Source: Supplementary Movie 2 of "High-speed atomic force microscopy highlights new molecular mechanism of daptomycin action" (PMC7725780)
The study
The authors use high-speed atomic force microscopy (HS-AFM), without labels, to watch the lipopeptide antibiotic daptomycin (Dap) act on lipid membranes, alongside electron and optical microscopy of Bacillus subtilis and free vesicles.

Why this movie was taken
It belongs to a time series on an artificial bilayer with no cells. A membrane of the lipid POPG lies on flat mica, at 37 °C in buffer with 1.25 mM calcium, and has been exposed for tens of minutes to a low Dap dose (0.6 µM, below the dose that stops bacterial growth). It is a single panel. Colour reports surface height, not fluorescence: darker is lower and brighter is higher, with a full colour scale of 4 nm. The full image is 150 × 150 nm (256 × 256 pixels), at about 83 ms per frame. The printed clock, in seconds, runs from 0 to 1.5865 s. No scale bar is visible in the frames supplied, and the file may hold repeated frames.

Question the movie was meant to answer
What does the membrane surface look like at this stage of Dap exposure, and do any features on it change position, shape or spacing over time?

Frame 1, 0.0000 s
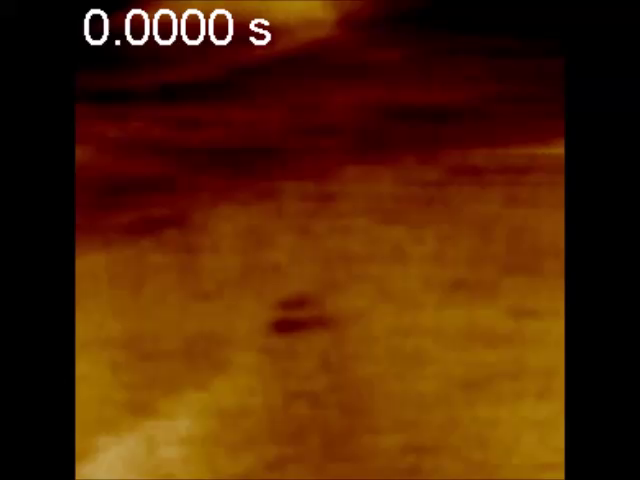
A fluid sheet of POPG, a negatively charged lipid found in bacterial membranes, lies on mica and presents its outer leaflet to the tip. In general, POPG diffuses laterally and its packed tails seal the bilayer. From other work, calcium raises daptomycin's affinity for phosphatidylglycerol and lets it insert and assemble into oligomers (PMC9702088). This movie asks whether a low dose leaves structures that persist, move or interact over seconds.

After tens of minutes of exposure, the membrane is neither flat nor uniformly disrupted. A broad, fairly continuous surface stands above a lower region along an irregular boundary. That lower region might be thinned lipid, a membrane gap or simply uneven height; this frame cannot decide, and scan-line streaks blur its texture. Within the higher surface, along a faint broad trough, two narrow depressions, roughly 10 and 17 nm long, lie with centres about 7 nm apart, separated by a higher strip. They probably mark local daptomycin–lipid rearrangement, but could be shallow defects or incomplete pores, and tip broadening and line scanning may shape their outlines. Height alone does not identify daptomycin or show that the bilayer is pierced. The surrounding surface appears largely intact, consistent with a sub-inhibitory dose; motion and interaction remain untested.

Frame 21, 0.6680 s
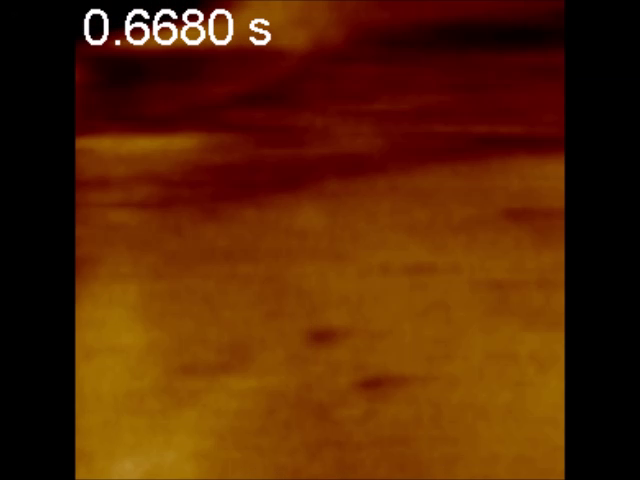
The two depressions swing about each other as a loosely held pair, then part. From 0 to 0.251 s their centres stay 7–8 nm apart while the line joining them tilts by about 50–70° one way and then back. By 0.334 s they lie about 26 nm apart, then 18–23 nm, without rejoining. Drift of the view would carry both equally, so they move independently.

Free walkers taking the relative steps seen after parting (10–30 nm per image) would stay this close for four images only a few times in a hundred, so a weak, breakable attraction is plausible, though one encounter cannot prove it. Each moves about 10 nm per image, at most about 23 nm, or roughly 0.0003 µm²/s. In other supported bilayers lipids diffuse at 1.5–3.2 µm²/s (PMC12412613), while short nanotubes spanning a bilayer on mica mostly stay below 0.001 µm²/s (PMC7368039). Each depression is therefore probably a multi-molecule daptomycin–lipid assembly, perhaps slowed by the mica; a small mobile defect remains possible. A fainter third depression beside the pair at 0.167 s may be another unit passing.

Between 0.585 and 0.668 s the lower region's margin rises while the sheet's relief flattens and the depressions look shallower. Such an abrupt change across the whole image points to altered tip tracking more than to membrane repair.

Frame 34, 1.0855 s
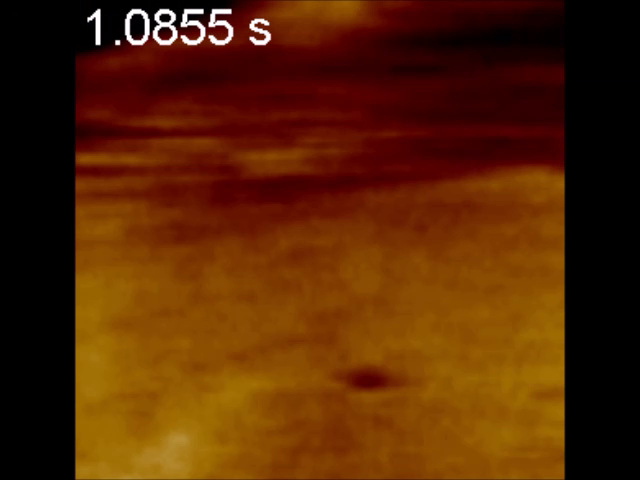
The two depressions diffuse back into close range, swing about each other again, and end as one larger depression. Their spacing falls from about 22 nm at 0.668 s to 13 nm at 0.752 s and 6 nm at 0.835 s, then widens to about 9 and 12 nm. Between 0.835 and 1.002 s the line joining them tilts by about 60–70° and back, so they jostle rather than lock together. A second encounter of this kind makes a weak attraction more plausible, though two crossings of random walkers could look the same.

At 1.086 s a single depression with a compact, deep core lies about 8 nm from the pair's last midpoint. It covers about 110 nm², close to the summed areas of the two units one image earlier (about 75 and 42 nm²), and it is deeper than either. That favours two assemblies in contact. In membrane theory, inclusions that distort the lipid attract at short range, over about two to three bilayer thicknesses (PMC8727768), which would suit these spacings. However, one lone unit covered as much at 0.418 s, so a partner that dispersed or slipped between scan lines is not excluded.

The surrounding membrane stays continuous, while the lower region's margin keeps fluctuating without spreading clearly.

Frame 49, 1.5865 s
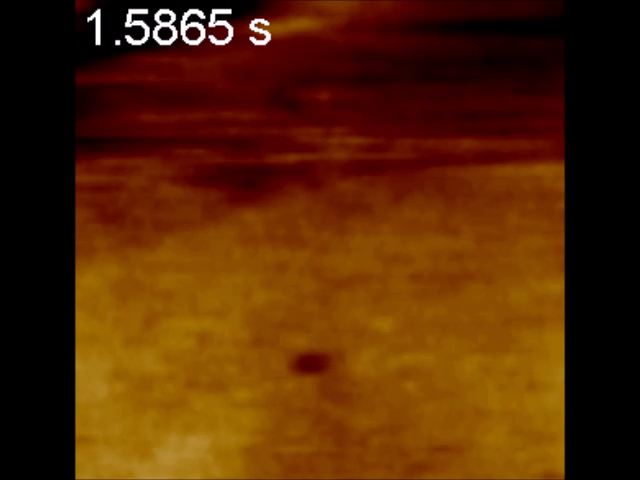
The two assemblies appear to associate reversibly, merging into one depression and coming apart again. A single depression persists at 1.169 s, about 24 nm from its previous position, then is 17–20 nm long at 1.253 s. By 1.336 s two depressions are distinct again, with centres about 13 nm apart. One image later, still 13 nm apart, the pair tilts the other way, by about 33° if the partners keep their sides. They close to roughly 9 nm at 1.503 s and end as one compact depression within 4 nm of their midpoint. This makes permanent fusion or dispersal at 1.086 s unlikely, though a lost and replaced partner remains possible.

The elongated and final depressions each cover about 120 nm², matching the pair seen at 1.503 s (about 115 nm² together) and larger than most separated units, which cover 40–80 nm² and once about 110. Both are therefore probably two touching assemblies that the tip cannot separate. The one at 1.169 s, at 76 nm², could be a single unit whose partner was missed. Probably the daptomycin–lipid assemblies attract weakly, perhaps through shared lipid distortion, while thermal motion keeps separating them.

The surrounding surface remains continuous, and the lower region's margin fluctuates without clear spread, so these encounters do not visibly break up the membrane within 1.6 s.

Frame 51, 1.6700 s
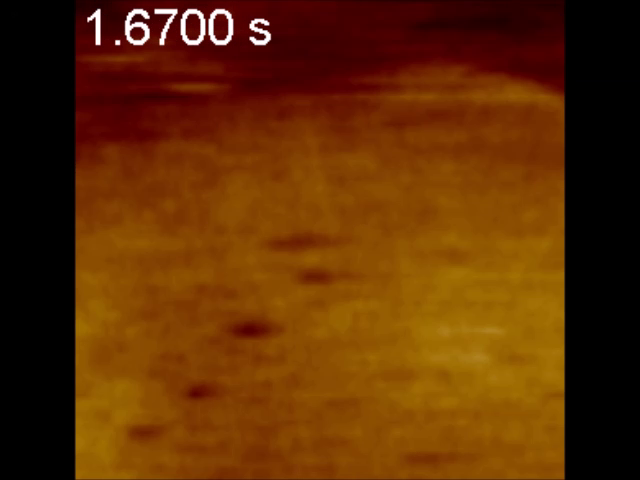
The membrane now shows five depressions where the previous image showed one, and the view itself has moved. The broad trough in the sheet and the sheet's margin are displaced together by about 45 nm, mostly sideways. The lipid has therefore not spread into the lower region; the tip is scanning neighbouring membrane. The jump is so abrupt that unrecorded time may lie behind it, so the true gap may exceed the printed 83 ms.

The five lie in a staggered chain, mostly 20–26 nm apart with two about 12 nm apart, and a fainter one sits at least 65 nm from the rest. At least three, probably four, of the five lie on membrane that was already in view, where only one depression had been visible, so fresh territory alone does not explain them. They may be separate daptomycin–lipid assemblies that diffused in, formed here, or came apart from tighter groups.

One fast assembly recorded repeatedly is unlikely. Each depression is drawn over several scan lines without moving far, yet that unit would have to jump 12–26 nm between them, within about 6–11 ms each time. The sheet between depressions remains continuous, so more depressions do not yet mean visible breakdown.

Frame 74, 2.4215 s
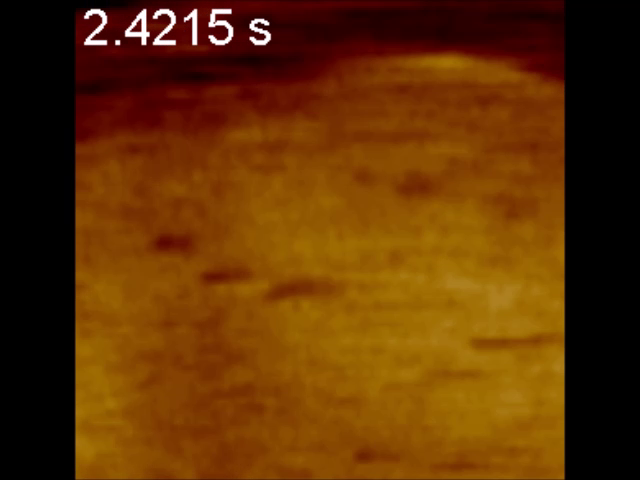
Several daptomycin–lipid assemblies now share this patch of membrane and keep diffusing without settling into a fixed arrangement. Most images hold three to five clear depressions plus fainter ones, in a pattern that changes each time: two nearly touch, about 8 nm apart, at 2.004 s, then the group spreads over the next images. By 2.422 s three form a staggered row 19–23 nm apart, with fainter ones scattered farther away. Some lie side by side on nearly the same scan lines, as at 2.338 s, which one assembly could hardly produce, so these are separate units.

The assemblies do not use the sheet evenly. About two-thirds of the clear depressions, and most of the deepest, lie within 20 nm of the axis of the shallow trough, about a quarter of the imaged width. The earlier pair also stayed along that trough. Thinner or curved lipid, or the mica beneath, may hold or slow them there; this is a guess. The drawn-out, faint marks lie mostly outside it and may be faster units caught in passing, so the exact count is uncertain.

The brief close contacts show no lasting cluster or pore growth. The higher surface's margin wavers but advances no farther overall, as expected if the earlier jump was a shift of view.

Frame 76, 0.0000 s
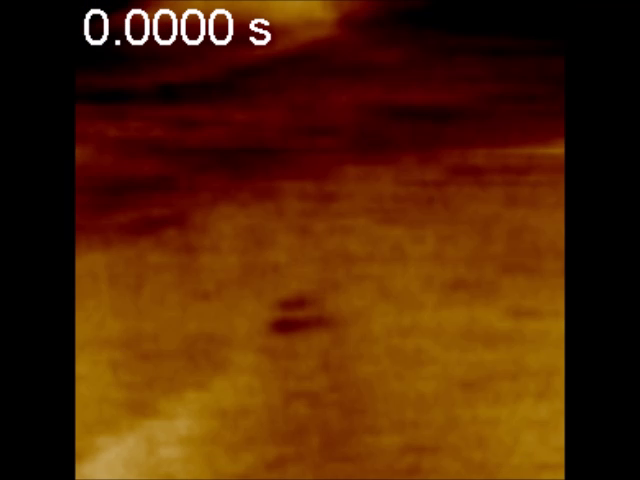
The membrane has not healed or lost its extra assemblies: the clock is back at 0.0000 s and the same close pair of depressions lies in the same surroundings, so the movie has restarted and this is the opening state again. It adds no new time point and is no evidence that daptomycin's effects reverse.

The replay does allow a start-to-end comparison. The higher surface's margin lies roughly 20–35 nm farther back here than at 2.422 s, and the broad, shallow trough deeper in the sheet sits about 40 nm to one side. Moving the later image by that amount makes the sheet's relief match this one closely, so these are the same trough and margin seen through a shifted view, and the sheet has neither grown nor retreated measurably. Within the membrane common to both views there is one pair here, but usually three or more depressions later. The local number therefore rose, by units moving in, separating or forming, which the movie cannot tell apart. The sheet remains continuous at both times, without visible large-scale breakdown.

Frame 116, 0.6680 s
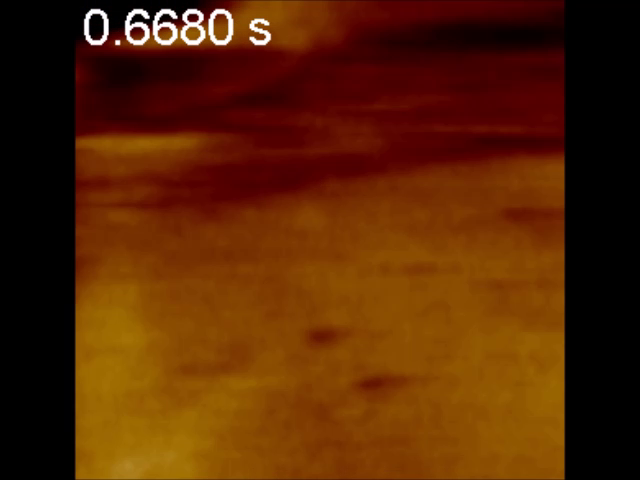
The membrane shows nothing new in time: this is a slower replay of the first 0.668 s, so the same pair swinging and then parting between 0.251 and 0.334 s is not a second, independent encounter and adds no weight to an attraction between assemblies.

Looking again, the stretch involves more than two marks. The faint third depression at 0.167 s lies about 15 nm from the deeper member of the pair and is gone one image later. At 0.668 s a shallow, drawn-out mark lies about 40 nm to the side of the two distinct depressions, with another near the sheet's far edge. These may be fast daptomycin–lipid assemblies caught in passing, or slight undulations of the sheet. If assemblies, some of the later crowding existed from the start, and partners could have been exchanged unseen, making step lengths uncertain.

The high ridge deep in the sheet shrinks in the same single image, between 0.585 and 0.668 s, in which the lower region's margin rises and the depressions become shallower. The sheet's relief hardly changes between earlier images, so a sudden change in how the tip follows the surface is likelier than reshaping of the bilayer.

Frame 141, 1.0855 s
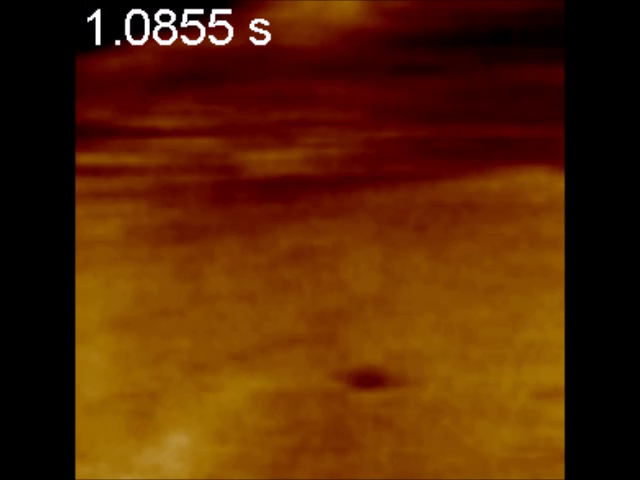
Nothing new happens in the membrane here: these are the same images described earlier from 0.668 to 1.086 s, so the close approach and the single depression that follows do not count as a further encounter.

The replay does support two real assemblies during the encounter. If scan lines are evenly timed, the tip passes between the paired depressions in only about 3–5 ms. One assembly jumping 6–12 nm that fast should wander several tens of nanometres between images, yet the pair's midpoint moves only about 12 nm or less per image from 0.752 to 1.002 s. Two slow units swinging about each other fit better, though lasting attraction remains unproven.

The shallow, drawn-out mark beside the pair at 0.668 s fades by 0.835 s, and a similar one appears about 40 nm from the pair at 1.002 s, then is gone. It may be a third, faster unit passing, or an undulation, so it is weak evidence for early crowding. The single depression at 1.086 s is as large as the preceding pair together, which favours contact, but a missed partner is not excluded.

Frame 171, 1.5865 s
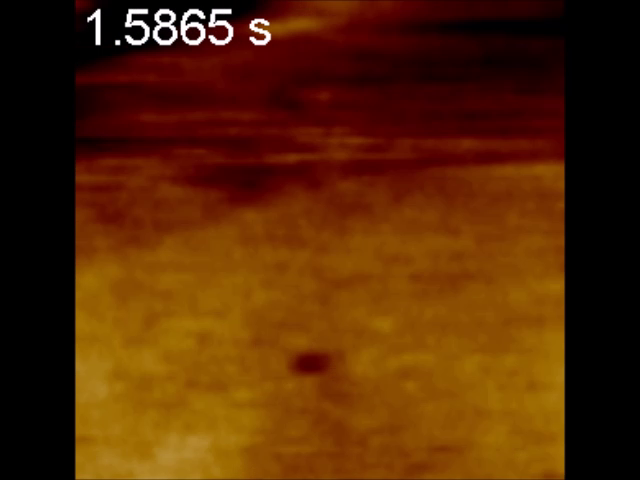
The membrane gives no new evidence in time: this is the replayed stretch from 1.086 to 1.587 s, so one depression appearing as two and then one again is not a further encounter.

It does strengthen the case for two real daptomycin–lipid assemblies in the middle of the sequence. At 1.503 s the paired depressions, about 9 nm apart, lie on largely overlapping scan lines, so one assembly would have had to hop back and forth within a few milliseconds to be drawn twice.

The shapes also fit contact better than loss. The elongated depression at 1.253 s, roughly 17–20 nm long and only about 6 nm across, has the outline of two touching units lying side by side along a scan line. The final one is compact, about 12 nm long, but thicker, with an area like that of the pair just before it and a centre within about 4 nm of that pair's midpoint, as if the two had drawn closer together. Neither image resolves two minima, so a true merger, a tight pair and a lost partner beside a deep unit cannot be told apart with certainty. The low region's margin only flickers, and the surrounding sheet stays continuous.

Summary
POPG forms a fluid bilayer, and in other work daptomycin with calcium binds its phosphatidylglycerol headgroups, inserts and forms oligomers (PMC9702088). Here, after tens of minutes at low dose, a continuous higher sheet borders a lower region of uncertain nature and carries small mobile depressions, probably daptomycin–lipid assemblies, though membrane defects remain possible. Two swing about each other 7–8 nm apart from 0 to 0.251 s, part to about 26 nm by 0.334 s, and approach to about 6 nm at 0.835 s, swinging again. One larger depression is visible at 1.086 s, two again from 1.336 to 1.503 s, and one at 1.587 s; reversible contact fits best, but a missed or exchanged partner is possible. At 1.670 s the view jumps by about 45 nm across the membrane, perhaps with time unrecorded. From then to 2.422 s, three to five clear depressions usually appear in shifting patterns, mostly on membrane already seen, so new territory alone does not explain them. The clock then restarts, so later images are a replay, not recovery. No depression grows progressively, and the sheet stays continuous.

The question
The movie answers this largely. At this stage the membrane is an uneven but continuous sheet with shallow depressions roughly 10–20 nm long. They change position and spacing, and close pairs also turn back and forth by tens of degrees, as at 0–0.251 and 0.835–1.002 s. Apparent shape also changes, but line-by-line scanning of moving objects could elongate them. Independent movement is clear because spacing changes, which drift alone cannot produce. The companion movie of the first minutes marks small raised spots instead, so depressions may belong to a later stage. The movie does not show whether they contain daptomycin, pierce the bilayer or truly fuse, and it includes no untreated membrane.

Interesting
First, paired depressions repeatedly stay within about 6–13 nm for several images while swinging about each other. Attraction through distorted lipid, which theory places at a range of two to three bilayer thicknesses (PMC8727768), could explain this. Free walkers with the steps seen after parting would hold the first pairing only a few times in a hundred, but one pair was followed; confidence is low to moderate. Many longer tracks compared with simulated non-interacting walkers would test it.

Second, the clear depressions lie mostly along one shallow trough in the sheet, before and after the view shifts, and move about 10 nm per image (at most about 24 nm), or roughly 0.0003 µm²/s, far slower than lipid. Drawn-out marks, mostly outside the trough, may be faster units. Local lipid thickness, curvature or mica contact could hold the slow ones; confidence is moderate for slow motion, low for the cause and for two classes. Faster line scans and a membrane decoupled from mica would help.

Third, the single depressions seen between pairs are mostly about as large as two units together (110–120 nm², against 40–80 nm² for most separated ones), which suggests reversible contact; confidence is moderate to low, because the tip blurs outlines and a lone unit sometimes looks as large. Untreated membrane, calcium chelation and a daptomycin dose series would test their origin and size; simultaneous conductance recording would test for pores.

